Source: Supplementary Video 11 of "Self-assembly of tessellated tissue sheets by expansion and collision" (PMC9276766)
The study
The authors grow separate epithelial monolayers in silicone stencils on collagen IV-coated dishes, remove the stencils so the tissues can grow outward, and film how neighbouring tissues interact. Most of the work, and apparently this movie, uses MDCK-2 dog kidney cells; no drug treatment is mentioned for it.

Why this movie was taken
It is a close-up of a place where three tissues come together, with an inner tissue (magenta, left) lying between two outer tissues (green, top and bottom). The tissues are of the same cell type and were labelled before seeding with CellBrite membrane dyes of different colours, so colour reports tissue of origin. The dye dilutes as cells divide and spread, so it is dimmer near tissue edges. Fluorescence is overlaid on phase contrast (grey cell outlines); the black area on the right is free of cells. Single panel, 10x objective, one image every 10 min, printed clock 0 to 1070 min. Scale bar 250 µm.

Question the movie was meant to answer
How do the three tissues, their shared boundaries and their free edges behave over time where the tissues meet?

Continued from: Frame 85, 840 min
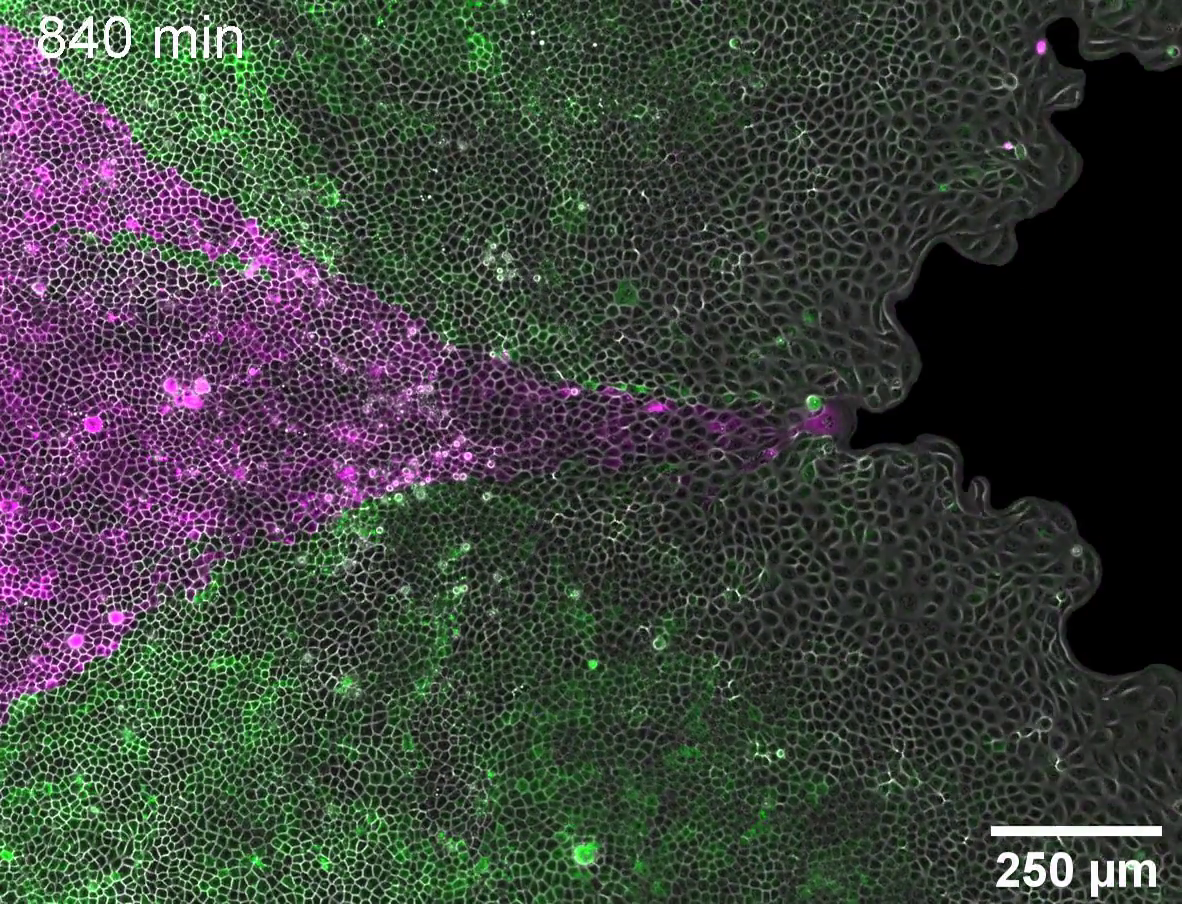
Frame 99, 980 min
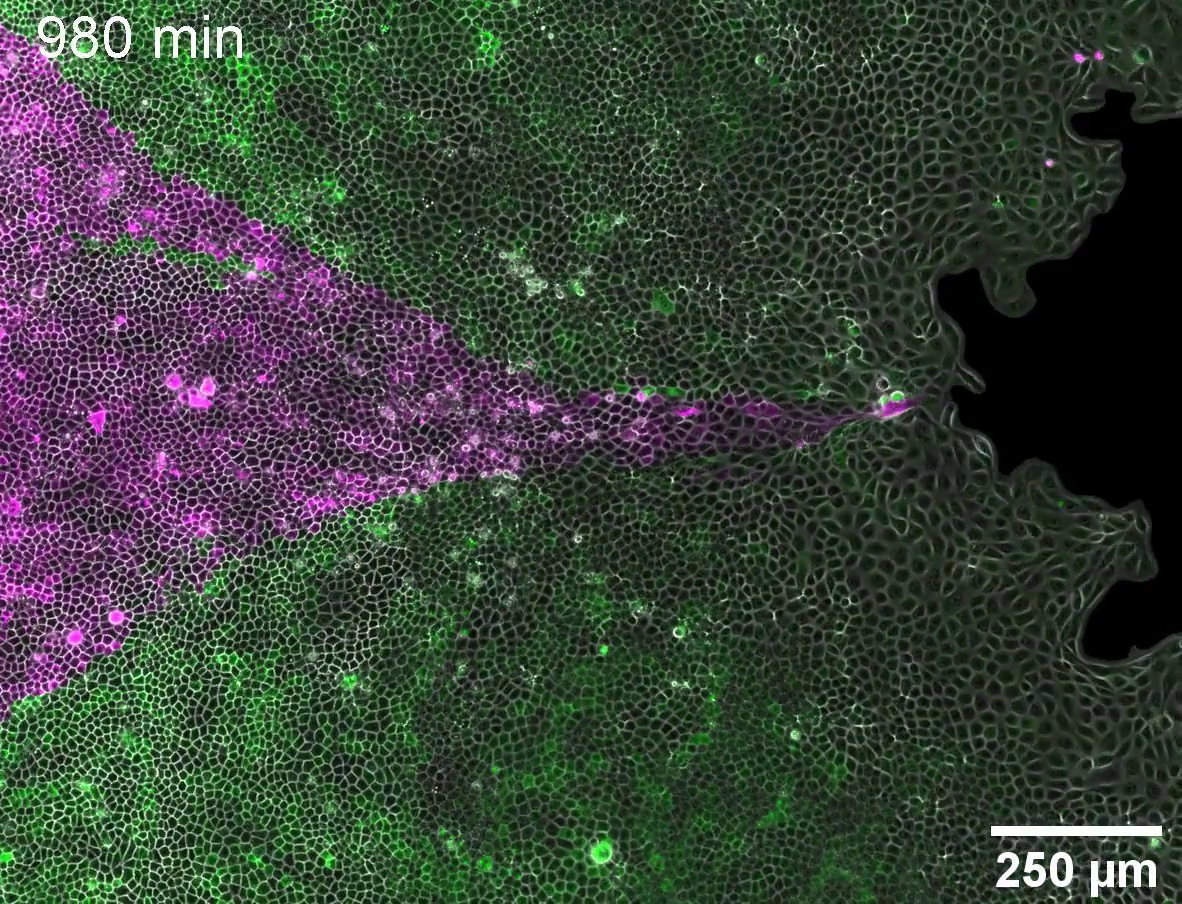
The inner tip cell loses its visible contact with the free edge, although the bay ahead of it does not seal. Its lamella borders open substrate at 880 min; by 890-900 min a thin sheet with its own outline lies in front. At 910 min a finger bridges the bay's mouth and briefly encloses it, but the bay is open again at 920 min. A notch about 40-60 µm wide persists while its floor fills with cells, and by 980 min the tip lies roughly 40 µm behind the open margin. Dye is too dilute to say whether the cells ahead are outer or dim inner cells.

The tip cell continues to advance about 110 µm, changing from a broad cell with a lamella into a thin spindle that still tapers toward the margin. It is probably pulled by neighbours and squeezed laterally, although it could also crawl beneath them. The upper-seam cell moves about 45 µm and the deep clump about 10 µm, so deformation is concentrated in the stem while the packed interior is nearly stalled. The misplaced strip stays coherent.

The rounded outer-labelled cell beside the tip travels with it and splits into two labelled bodies at about 950-960 min, one of them dimmer. That fits a delayed division, although fragmentation of a dying cell could look similar.

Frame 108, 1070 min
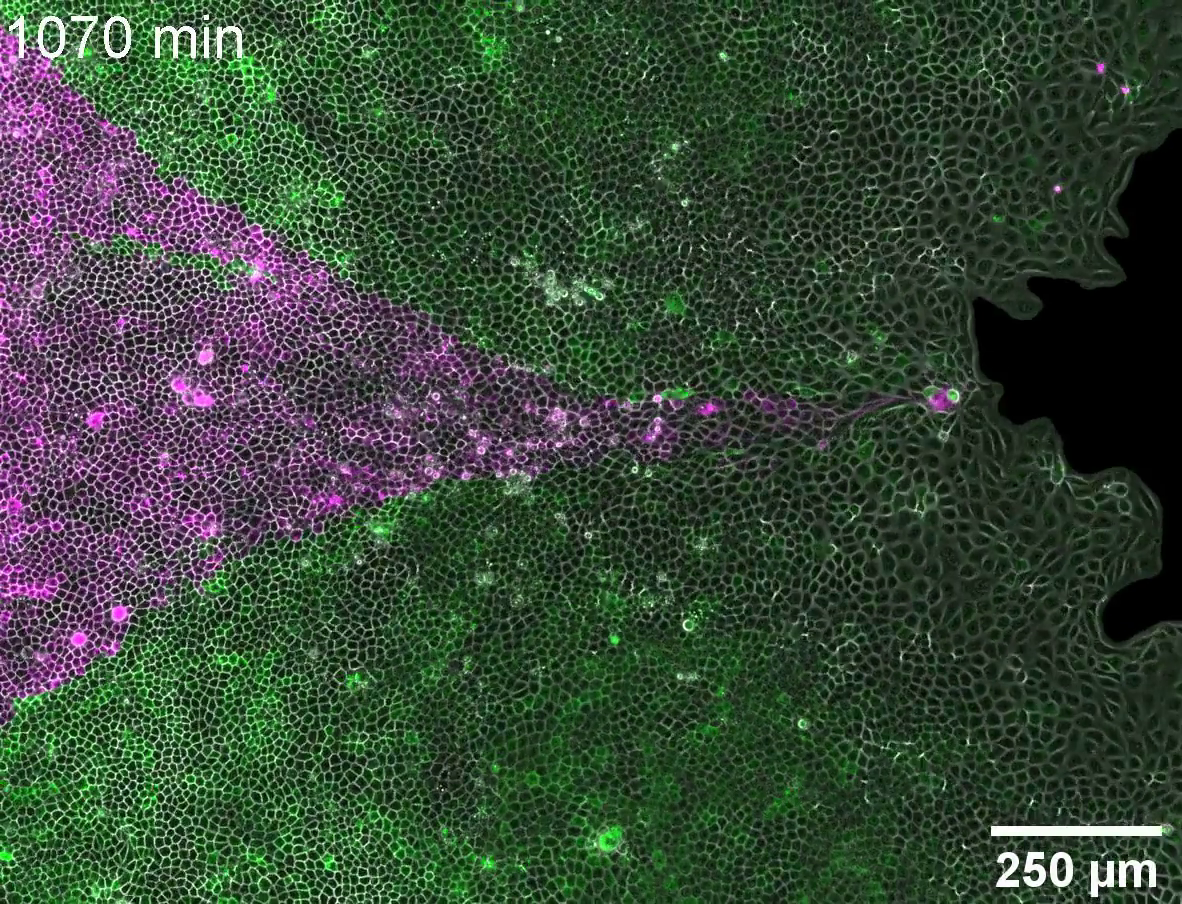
The free edge ahead of the inner tip moves on as one continuous front while the tip stays just behind it. The tip advances roughly 70 µm and the margin ahead about 60 µm, so their separation changes little. A labelled cell at the stem's neck moves only about 30 µm and the deep clump barely at all, so the connection stretches into fine strands about 40 µm longer. The tip is probably towed by neighbours through E-cadherin junctions. The notch in front of it is bridged by its fingers at 1010 min, reopens at 1020 min and has flattened by 1030 min.

The tip cell's spindle shortens progressively, from about 55 to 33 µm, and is almost round by 1060 min. It may be losing traction, rounding for division or starting extrusion. Of the two outer-labelled bodies beside it, one flattens and dims while the other stays round, as if one of two daughters respread and the other failed to, or one fragment were being cleared.

The upper tissue's deep notch is bridged at 990 min, opens at 1000 min and is bridged again by 1010 min, enclosing a bare pocket that is gone by about 1060 min. Several rounded cells, probably dividing, appear near the lower margin. Away from the strands, the seams remain sharp, so same-type tissues can keep distinct territories even as their fronts meet.

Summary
MDCK sheets expand as margin cells crawl on open collagen IV and pull followers through cell-cell junctions, probably E-cadherin-based. At 0 min three collided tissues share a bay, with the inner tissue as a broad wedge. It is carried forward while the outer tissues converge. Margins join by bridging first and filling later: lobes or fingers touch, trap a bare pocket, and the pocket shrinks. The gap between the inner lobes is gone by about 380 min; the lower cleft is bridged at 600 min and filled by about 650 min. By 840 min the wedge ends in a stem, with one large cell reaching the free edge. Other cells lie ahead of that cell from about 890-900 min, yet a notch stays open in front until about 1030 min, and at 1070 min the compact tip trails the common front on thin strands.

From 280 to 1070 min the tip travels about 600 µm, the deep clump only about 90 µm. Front traction plus lateral convergence, with a packed and slowing interior, would explain this drawing out. Forces and junction proteins are inferred, not imaged.

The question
The inner tissue advances between its converging neighbours and is drawn into a long neck, which the authors call an "escape". The seams lengthen but stay sharp away from the tip, with little mixing: compare 0, 560 and 1070 min. Progressive loss of the inner front shows at 280, 560 and 840 min, and the tip set back from the edge at 980 and 1070 min. In the companion Supplementary Video 12, the outer tissues meet ahead of the inner one by 840 min and the inner front stays blunt. This suggests that reaching open substrate for hours is what allows the long neck.

The movie answers the descriptive question clearly for narrowing and boundaries. It does not show whether the inner tissue is finally cut off, because dilute dye leaves the origin of the cells ahead of the tip uncertain. The overlay also shades enclosed gaps like tissue and seems to hide detached cells, so single-frame closures and vanishing fingers are unreliable. Traction, pressure and proliferation are unmeasured, and this is one junction.

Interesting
First, the tip cell is large and keeps its dye although its tissue thins to strands. It may be a leader that has divided little, perhaps a polyploid one; its later compaction may mark lost traction. Confidence is low to moderate. Nuclear and membrane reporters, traction microscopy and ablation of the strands or the cells ahead would separate towing from crawling.

Second, small round bright bodies accumulate around the stem's base and lower seam, clearest at 840 and 1070 min. Two rounded cells near the tip also became pairs in which one member flattened and the other stayed round, so divisions with a lost daughter may contribute. Convergence could crowd cells into extrusion, though mitoses or debris would look similar. Confidence is moderate for accumulation, low for cause. Caspase and mitotic reporters, z-stacks and altered seeding density would test this.

Third, a misplaced strip of outer-labelled cells stays coherent inside the inner tissue throughout. Neighbour exchange there is probably rare, so seams could persist without differential adhesion. Confidence is moderate. Nuclear tracking would measure exchange, and mosaic E-cadherin knockdown would test whether junctions limit it.

